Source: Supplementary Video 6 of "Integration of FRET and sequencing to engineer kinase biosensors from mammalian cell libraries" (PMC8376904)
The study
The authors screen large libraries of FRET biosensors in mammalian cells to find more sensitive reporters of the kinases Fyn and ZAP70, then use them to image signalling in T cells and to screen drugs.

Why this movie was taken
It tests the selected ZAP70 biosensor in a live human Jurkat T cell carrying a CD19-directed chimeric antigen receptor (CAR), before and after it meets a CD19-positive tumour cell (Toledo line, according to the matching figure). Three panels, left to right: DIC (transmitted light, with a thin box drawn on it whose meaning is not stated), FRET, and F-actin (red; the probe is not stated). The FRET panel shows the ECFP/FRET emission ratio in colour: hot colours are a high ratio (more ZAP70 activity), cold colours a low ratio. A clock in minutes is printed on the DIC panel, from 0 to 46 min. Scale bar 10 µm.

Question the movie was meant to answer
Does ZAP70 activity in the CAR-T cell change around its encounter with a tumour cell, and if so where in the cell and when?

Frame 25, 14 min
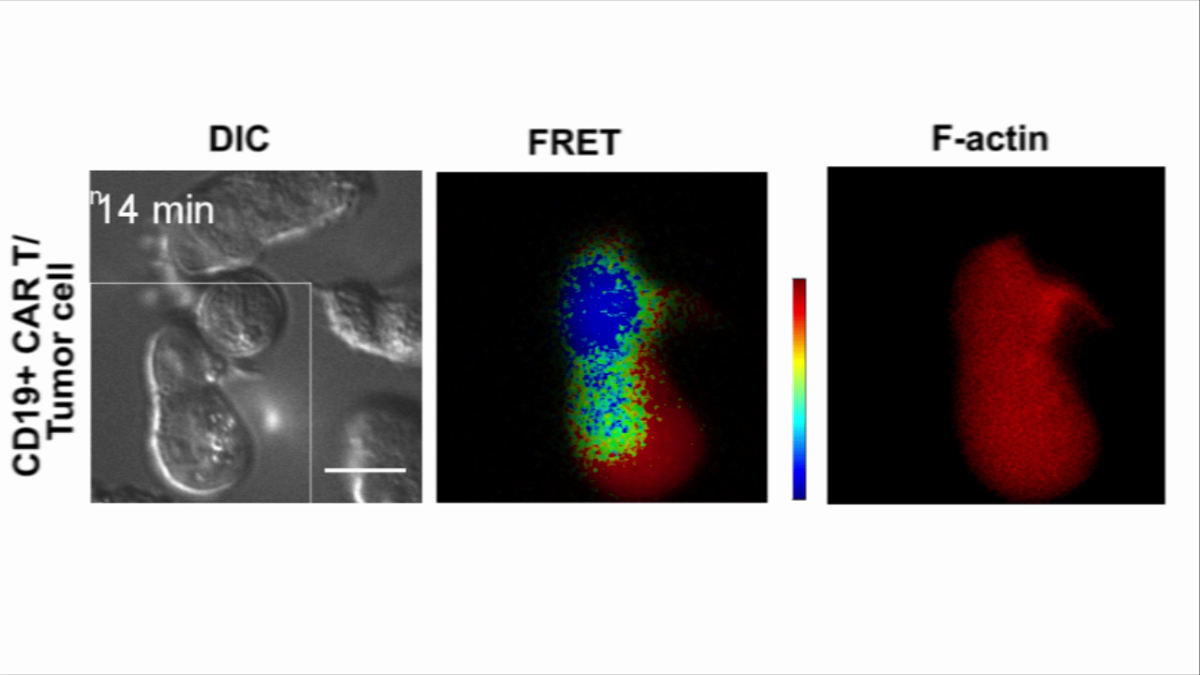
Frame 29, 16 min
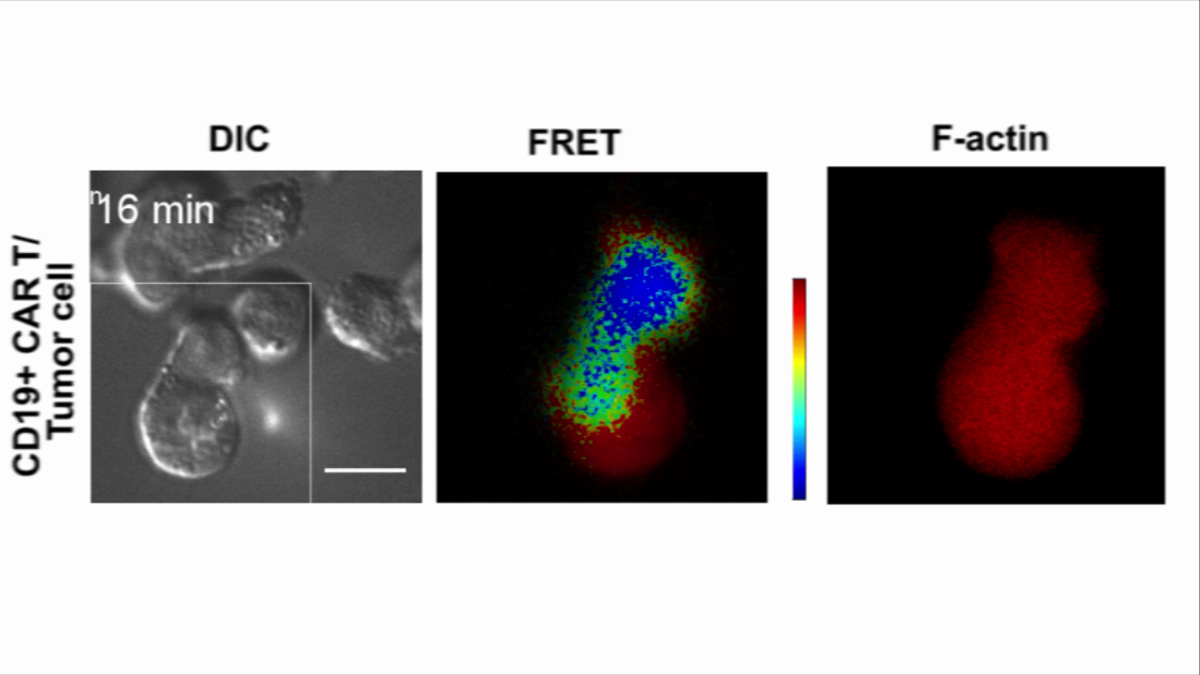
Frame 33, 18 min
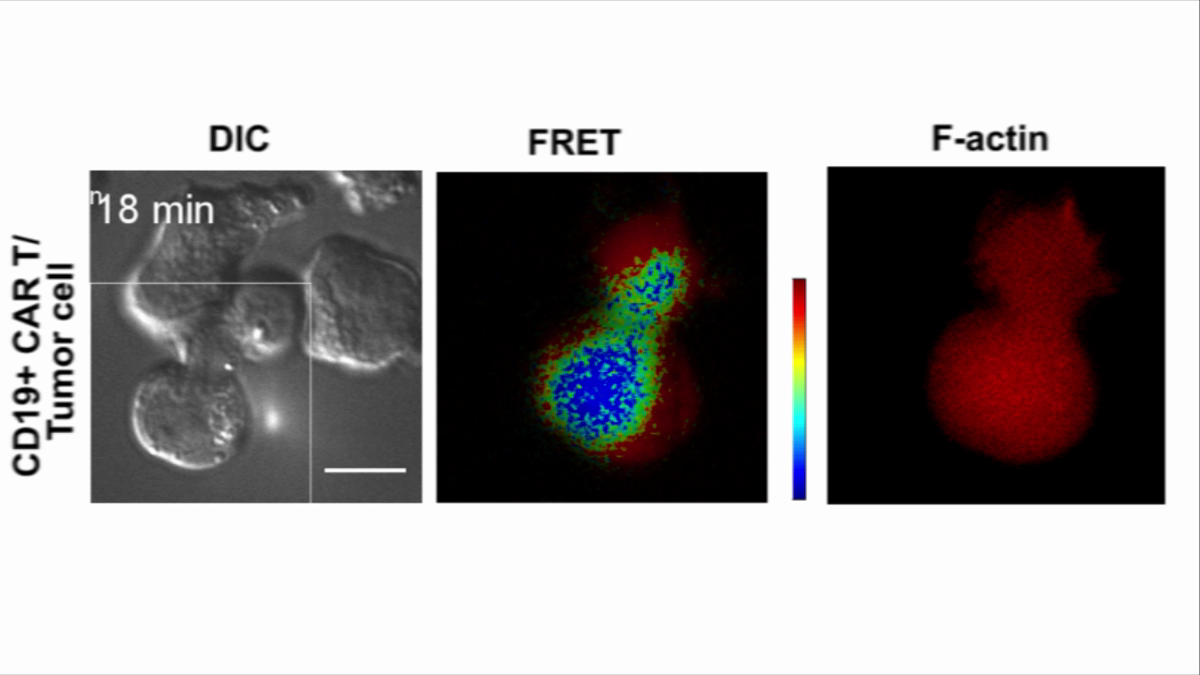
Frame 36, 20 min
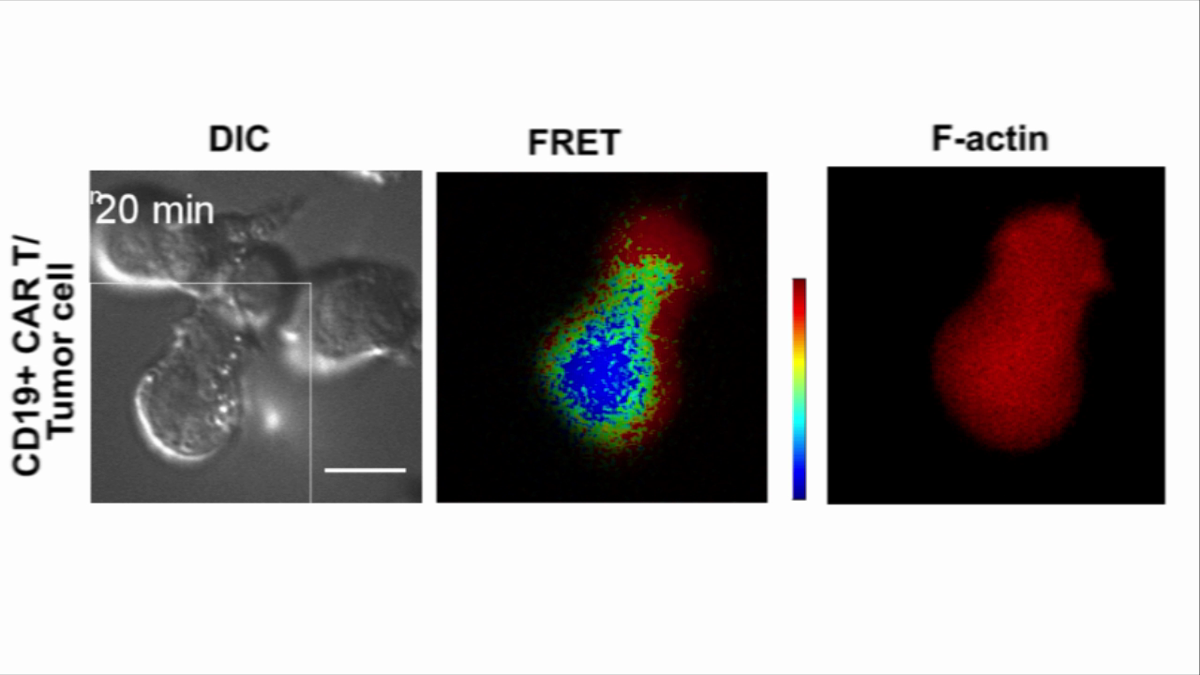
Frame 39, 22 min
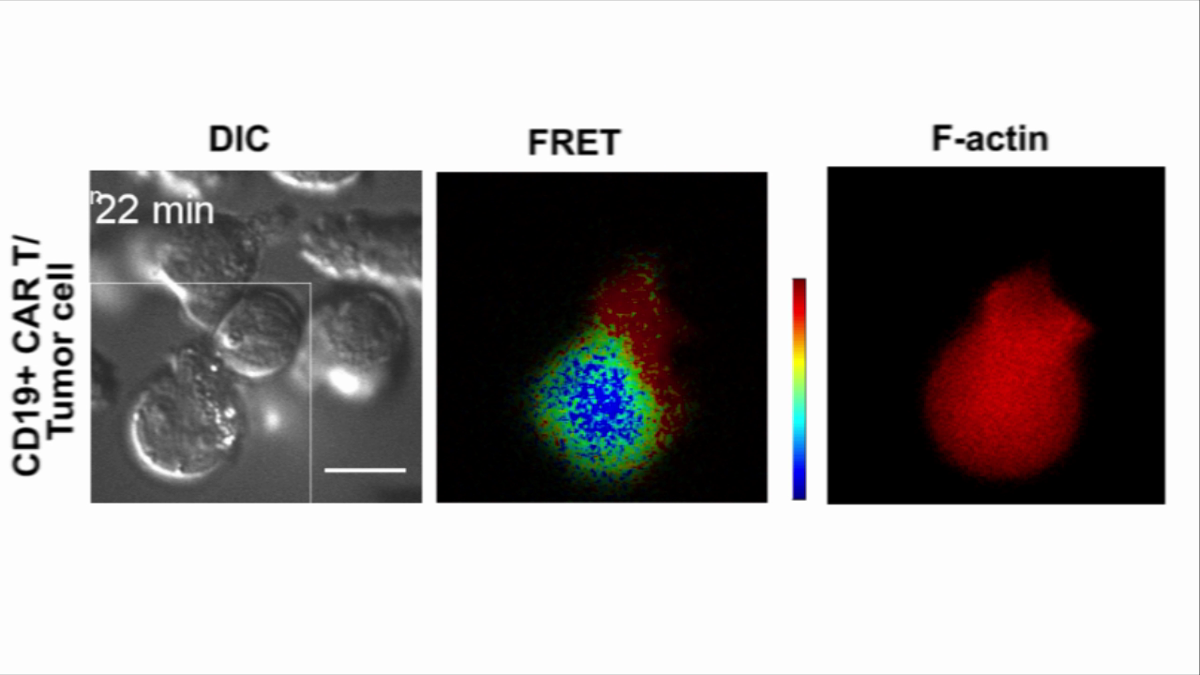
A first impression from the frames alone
High and low kinase-reporter states sit side by side in one cytoplasm across a sharp boundary. Seen: from 14 to 20 min the cell splits into a continuous low-to-intermediate strip, running through the neck, and a smooth maximal zone beside it. At 14-16 min this split runs through the granular rear lobe while the compact low core is in the other lobe, so a nucleus-versus-cytoplasm layout does not fully explain it. Known: a freely diffusing cytosolic protein mixes over a few micrometres in about seconds, and this pattern appears in images 2 min apart. Inference: some sensor may be anchored or slowed, a local kinase-phosphatase gradient may be maintained, or organelles may partition the cytoplasm. Less exciting options are the nucleus or neck overlapping in depth, clipping that exaggerates a shallow gradient, or cell movement between the ECFP and FRET exposures. The boundary is clearest while the cell is most deformed, which keeps the motion artefact alive.

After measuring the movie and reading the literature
Hot and cold reporter zones in one cell
In four consecutive images of one CAR-T cell stretched near tumour cells, the kinase-reporter picture splits into a cold body and a uniformly "maximal" zone, but the colour scale is clipped and neither a barrier in the cytoplasm nor an imaging mismatch could be tested directly.

The decisive tests could not be run: the raw ECFP and FRET images, exposure order, a nuclear marker and a phospho-dead sensor are not available. What follows concerns one cell and four images.

Seen: from 14 to 20 minutes, as tumour cells arrive, the CAR-T cell stretches into two lobes and its ZAP70-reporter picture divides. A cold core with a green surround lies beside a smooth dark-red zone, in 4 of 4 images. The red zone covers about a quarter of the cell, against almost nothing before contact, and is fully saturated only then (4 of 4 against 0 of 20 other images). Its ratio exceeds the 0.4 limit by an unknown amount. It lies inside the F-actin outline.

"Sharp" needs care: the visible rise spans about 2 um and then clips. Nor is a nucleus excluded. By eye the cold core overlies smooth DIC material, front lobe first and then rear. The intermediate rear strip remains unexplained.

Cell movement between exposures stays a serious rival. A 2 um shift reproduces much of the pattern in 2 of 4 images, red areas tend to be those the cell then vacates, and the non-red part alone has the area and brightness of a whole earlier cell. Against it, the shift fits poorly in the other two images, and the predicted cold opposite edge is mostly missing. Fluocell documents brightness as the mean of both channels. If FRET were missing while ECFP was unchanged, the red zone should be about three-fold dimmer; brightness is continuous at the boundary in 4 of 4 images. It does decline on the approach, but so it does in later, quieter images. This test assumes the default display.

In Video 5, one antibody-stimulated Jurkat cell shows a milder hot-beside-cool layout, absent in one ZAP70-null cell with the same sensor; the saturated zone is absent. Repetition in the same experiment is untestable.

My reading, about 55%: high-ratio cytoplasm beside a cold nucleus and cell body, exaggerated by clipping and depth averaging. Channel mismatch is about 30%, a true partition within the cytoplasm about 8%. These are judgements; mechanism is untested.

The paper plots this cell in Fig 4j but skips 14-20 minutes, and reports polarised synaptic activity. The nearest opened precedent found ZAP-70 activity at synapse and opposite pole. What is left as new is the saturated zone beside a low strip in one CAR-T cell. Inspecting the raw channels at those four times would settle it.

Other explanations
1. Channel mismatch (ECFP and FRET recording different cell shapes), main cause about 30%. FOR: a rigid shift of about 24 px reproduces hot area with correlation 0.82 and 0.70 in 2 of 4 images (14, 16 min); hot zone enriched in area vacated by the next image, 0.59 vs 0.32, 0.24 vs 0.15, 0.29 vs 0.25, 0.70 vs 0.42 (4 of 4, weakly in 2); displaced actin protrusion at 14 min; the whole-cell brightness and area of the non-hot part; general Methods use a sequential filter changer. AGAINST: shift fit poor in 2 of 4 (0.30, 0.59); deep-low opposite rim largely missing in 3 of 4 and only partly present at 14 min (saturated-low fraction 0.25, 0.07, 0.01, 0.04); no dimming at the boundary in 4 of 4; outline p95 advance 11-48 px per 2 min; vacated-area enrichment also occurs at 24 and 30 min (0.40 vs 0.20, 0.24 vs 0.10), so it is not specific. Non-rigid motion untested.
2. Anchored sensor, steep kinase/phosphatase gradient or organelle partition, about 8%. FOR: texture-ratio correlation 0.45-0.58 in the 4 images. AGAINST: it exceeds the largest rotation null in only 1 of 4 (18 min); mobility and anchoring untested.
3. Low-signal edge division, under 5% for the deep zone: ordinary brightness and 41-54 px from the edge; may contribute to the rim (PMC8418531).
4. Second labelled cell, under 3%: F-actin total and outline argue against.

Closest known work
Nearest: PMC2211399 (passages opened), ROZA ZAP-70 FRET sensor, activity at the synapse and frequently the opposite pole, sometimes there first. Same: Jurkat, ZAP-70-dependent FRET, high zones at poles. Differs: TCR/superantigen, not CAR; sensor accumulates at poles. Left as new, if real: in one CAR-T cell, a saturated zone beside a low strip, at the rear at 14-16 min and at flank and tip at 18-20 min.
PMC8376904 (source, passages opened): polarised CAR synapse signal.
PMC8893275 (passages opened): ZAP70/ERK FRET in TSHR CAR-T; no boundary in the passages read.
PMC8418531 (passages opened): ratio artefacts at thin edges.
PMC7646842 (passages opened): display method.
PMC13237420 (search listing only): Lck FRET at the CD8 synapse.

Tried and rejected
FRET panel misregistered to F-actin as a whole: rejected, constant 4 px offset. Non-hot region being the cell at another time: best IoU 0.79 with shift, at 20 min against the 24-min outline (same time 0.71), below 0.86-0.88 before contact; a 40-min comparison behaves alike, so uninformative. Rigid shift model: mixed, 2 of 4; a weak test, since F-actin stood in for thickness, the nucleus was not modelled and R2 was negative at 12 and 18 min. Granule overlap: beats the rotation null in 1 of 4. First brightness decode showed a seam at the boundary, removed after recalibrating red. One script failed and was rewritten. P116 WT panel dropped.

